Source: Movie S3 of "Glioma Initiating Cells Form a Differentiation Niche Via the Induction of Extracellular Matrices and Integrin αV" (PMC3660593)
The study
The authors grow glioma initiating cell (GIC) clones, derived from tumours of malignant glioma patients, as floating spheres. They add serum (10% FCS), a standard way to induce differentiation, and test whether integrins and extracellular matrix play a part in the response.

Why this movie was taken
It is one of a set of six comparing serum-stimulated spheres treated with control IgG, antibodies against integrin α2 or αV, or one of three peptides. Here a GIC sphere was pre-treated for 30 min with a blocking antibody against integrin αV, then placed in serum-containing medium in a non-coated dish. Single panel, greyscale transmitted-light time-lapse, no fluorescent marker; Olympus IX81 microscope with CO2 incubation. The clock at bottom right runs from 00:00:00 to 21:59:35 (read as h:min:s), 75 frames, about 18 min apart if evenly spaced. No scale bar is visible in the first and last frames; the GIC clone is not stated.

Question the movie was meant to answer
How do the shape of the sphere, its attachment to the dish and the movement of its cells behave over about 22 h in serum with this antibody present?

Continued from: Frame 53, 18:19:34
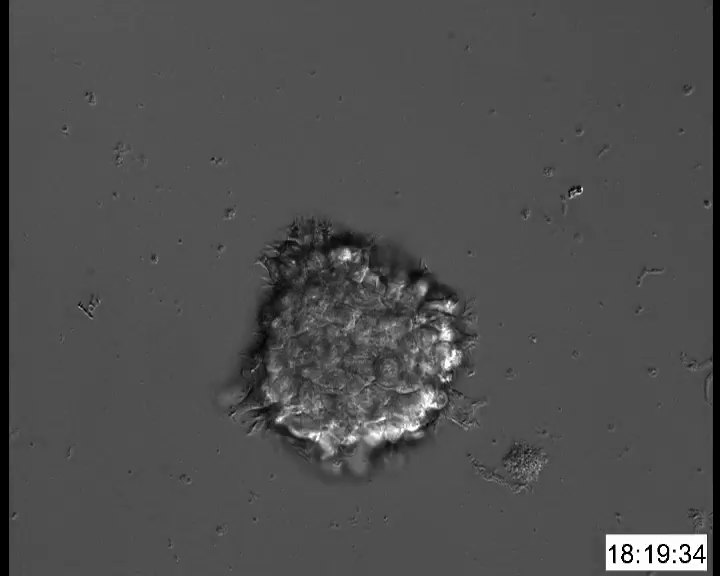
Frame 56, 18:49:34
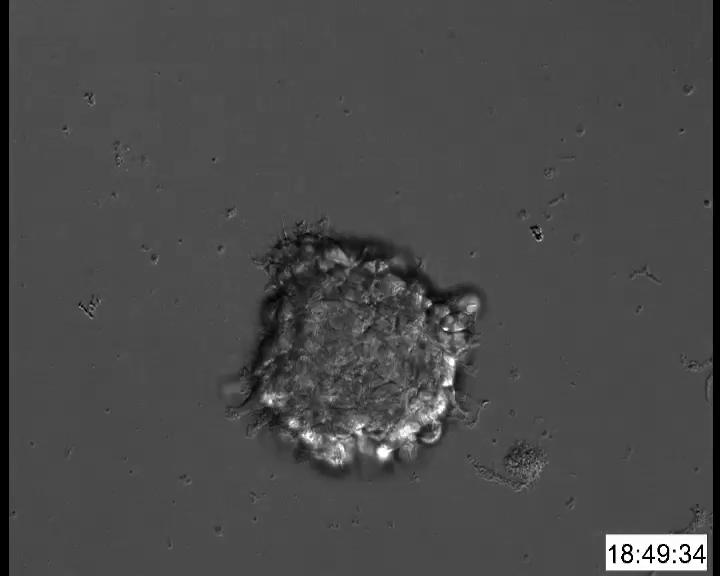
The sphere's footholds turn over on one side and hold on the other while its upper cells round up, so cohesion and contractility still prevail over spreading. The fan facing the lone body narrows to a pointed process by 18:29 and is reduced to short spikes by 18:39. By 18:49 a thin, bent process reaches out from the site. Such cycling fits adhesions that fail to mature, as expected if αV support is reduced, although other integrins may supply brief grip.

On the opposite lower flank, the many fine fingers consolidate into two thicker processes with splayed tips by 18:49. Their reach from the sphere does not shorten, so they look like surviving adhesions under tension rather than failed ones. They and the persistent upper-end tufts probably hold the sphere in place.

On the flank above the lone body, a projection at 18:29 becomes a rounded knob by 18:39 and a cluster of smooth, rounded bodies by 18:49. Loosening, rounding cells or large blebs are possible; none has detached. A smooth dome on the lower rim, clear by 18:39, also persists. No broad lamella forms and no cell migrates away.

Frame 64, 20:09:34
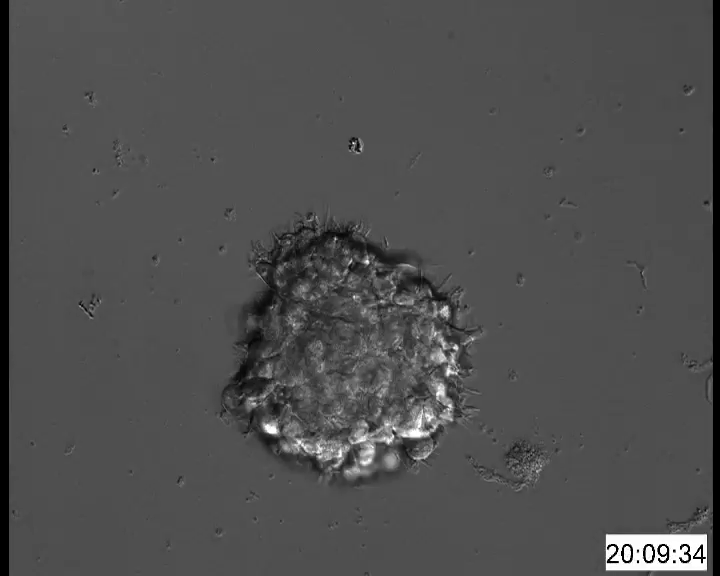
The sphere reabsorbs some bulging cells while it slowly widens at its two steadier footholds. Its outline grows by about 9% over these 80 minutes, a gradual gain rather than broad spreading. On the flank above the lone body, the smooth cluster is still prominent at 18:59, smaller by 19:19 and no longer distinct by 19:29. No cell is left outside, which favours retraction over shedding. The bent process facing the lone body has gone by 19:19, leaving short spikes.

A surface cell on the lower rim shows a similar cycle. By 19:29 it protrudes with spiky tips, by 19:59 it is elongated with a thin tail, and by 20:09 it has rounded up again, as if a brief hold failed under contraction.

On the opposite lower flank, the two splayed feet narrow but remain traceable to 20:09. By 19:59 a sharply focused, elongated cell lies over them where a blurred body had hung, possibly the same cell brought down toward the dish; it is rounder by 20:09.

The upper end broadens into a bristling lobe with cell bodies behind its tufts, so this site remains the likeliest anchor. A loose fleck drifts far while the sphere stays put, but no broad sheet or migrating cell appears.

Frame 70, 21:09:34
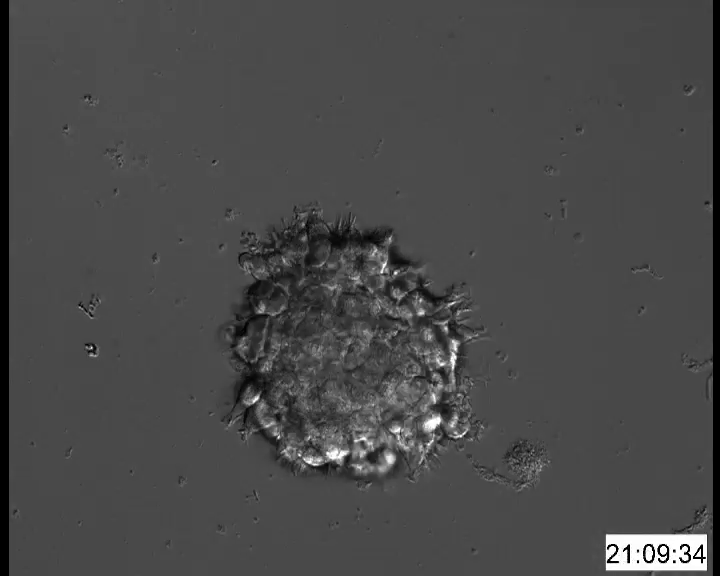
The sphere is gripping the dish longer at two sites, and cells at the upper end move outward onto their footholds. There the bristles splay into branched tufts by 20:19, and by 20:49 thin, flattened cell margins lie behind them. Rounded cell bodies or large blebs appear among these margins at 20:59 and fill much of the site by 21:09. The site's outer edge keeps advancing meanwhile, so cells following their own feet outward explains this better than failed grip, although the rounding shows that contractility still competes with spreading. The whole outline grows by about 8% in the hour.

On the flank above the lone body, spikes gather into a splayed tuft by 20:29 that lasts to 21:09, outliving many earlier feet. Other integrins or incompletely blocked αV could support it. Lower on that flank, the surface cell repeats its cycle: rounded at 20:09, spiky by 20:39, rounded again by 20:59.

On the opposite lower flank, a cell becomes teardrop-shaped with thin outward processes by 21:09; these could be new protrusions or retraction fibres. A loose fleck drifts far while the sphere stays put, but no cell migrates away and no broad lamella forms.

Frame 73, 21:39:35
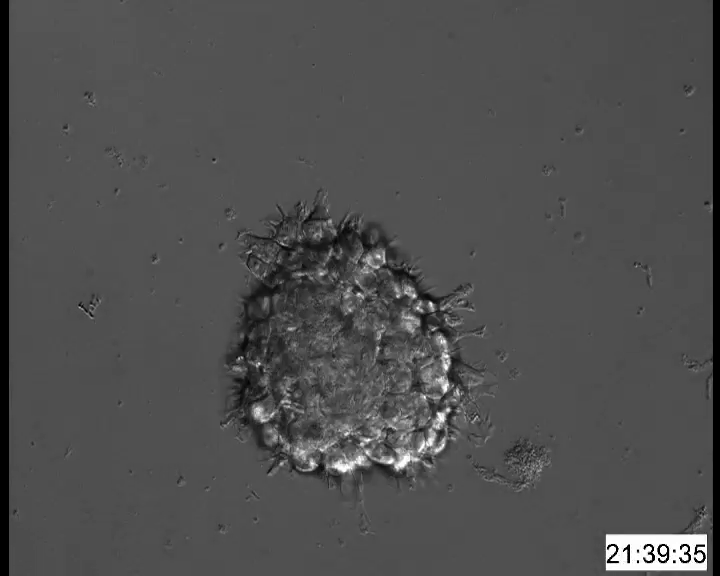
The sphere's edge cells extend again, and the upper end now shows local spreading. The cells that looked rounded there at 21:09 are replaced by 21:39 by angular, sharply outlined cells with pointed outward processes. The outer edge of this site keeps advancing slightly, so the rounding did not cost the cells their ground. Weak adhesions through other integrins, or incompletely blocked αV, could support this.

On the flank above the lone body, the splayed tuft lengthens into thicker fingers by 21:19 that last to 21:39, while more branched-tipped processes appear below it. The rounded cell lower on that flank pulls in by 21:29, leaving spikes and branched remnants. The teardrop cell opposite elongates by 21:19, then rounds against the rim by 21:29 with thin processes still outside it, favouring retraction fibres.

By 21:39 a long, thin process with a splayed tip reaches out from the lower rim, although debris may contribute to the tip. Protrusion remains vigorous, but no broad lamella forms and no cell leaves.

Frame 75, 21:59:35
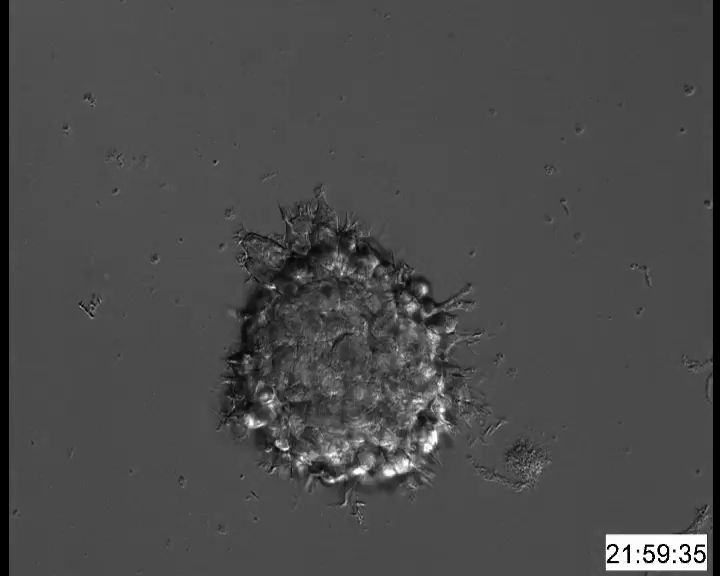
The sphere ends 22 hours in serum anchored at a few sites and spreading locally, but still cohesive. At the upper end, one angular cell keeps its place and flattens into a thin, wedge-shaped foot with a spiky outer edge by 21:59, and neighbouring angular cells also stand out beyond the main mass. This is the closest the movie comes to a lamella, and probably means that other integrins, or αV left unblocked, can support local spreading.

On the flank above the lone body, the thick fingers also persist. A small cell body shows at their base by 21:49, but a smooth dome bulges beside them by 21:59, so contraction or blebbing still competes with adhesion. The long process at the lower rim shortens by 21:49, and by 21:59 its splayed tip looks like a clump with no clear link to the rim, which favours failed grip or debris.

Including its feet, the outline is now about a third larger than at 17:49, yet no cell has migrated away. In the companion IgG movie, a sphere sends out long chains of cells by the same clock time. This fits αV blockade limiting the step from protrusion to broad spreading and migration, with one sphere seen per treatment.

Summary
Glioma initiating cells cohere as a sphere. Spreading requires their actin-driven protrusions to grip the dish and pull against cell-cell adhesion and cortical tension. At 00:00 the αV-blocked sphere is compact, with fine spikes. It drifts or rolls until about 05:30, slows by 07:10, and holds its place from about 10:50 while loose debris moves past.

From about 11:40 a slender, out-of-focus process marks a probable first basal foot on one lower flank. It keeps its place for about four hours, nearly vanishes at 15:40, and re-forms at 16:00. Meanwhile surface cells repeatedly bulge, bleb and extend spikes, then mostly draw back. The refocus to dish level by 17:49 shows finger-like feet at that same site, and others elsewhere. Some feet turn over quickly; those on the lower flank and upper end last longer. By 21:59 the upper end carries a few angular cells and one wedge-shaped, lamella-like foot, and thick fingers stand on the flank above the lone body.

Including its feet, the final outline is about 40% larger than at the start. The growth is gradual from about 12:00 and continues after the refocus, so the focus change alone does not explain it. The main cell mass stays cohesive, probably because narrow adhesions cannot overcome its tension.

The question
In serum with the αV antibody, the sphere becomes angular and fringed and widens modestly, but does not flatten into a broad sheet. It moves early (02:10–05:30), then stays put (10:50 onward), with a probable basal foot from about 11:40 and several feet from 17:49. Surface cells shift, round up and protrude, and a few spread at the upper end by the last hour, yet none is seen crawling away.

The movie answers the descriptive question; the remaining gap is that feet tucked under the sphere before 17:49 could be missed. The companion movies put it in context. The IgG sphere shows blurred basal feet by 10:30, long cell chains by 17:00, and by 21:59 covers more than four times its starting area. Spheres with α2 antibody or GRGESP peptide also spread widely, whereas the GRGDTP sphere stays compact like this one. This supports an RGD- and αV-dependent step, but each movie shows a single central sphere, of differing size, so replicates and a check of blocking are needed.

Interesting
1. Feet at the lower flank and upper end last for hours, while the fringe facing the lone body extends and fails within tens of minutes (17:49–19:19). Other integrins, residual αV or waning antibody could supply grip. In fibroblasts, αV integrins outcompete α5β1 for fibronectin and, once bound, help α5β1 build further adhesions [PMC5290147], so α5β1 alone might give only slow, sparse footholds. I am confident of the difference in lifetime, but not of its cause. Test by fresh antibody addition, combined αV/β1 blockade, and TIRF imaging of paxillin.

2. Large smooth domes last 10 minutes or more and then vanish without a visible free cell (13:30–14:10). They could be slow, bleb-like swellings recaptured by actin, or rounded cells reintegrating. Confidence is moderate that they are reversible, low on identity. Test with membrane and F-actin reporters, faster confocal z-stacks, a death dye and ROCK inhibition.

3. Branched fragments lie beyond retracting feet (17:59, 21:29), and separate streaks lie near the rim at 21:59. Cells may leave membrane or adhesion remnants when contraction breaks their grip, but debris is possible, so confidence is low. Test by membrane labelling before plating, then integrin staining of the fragments.

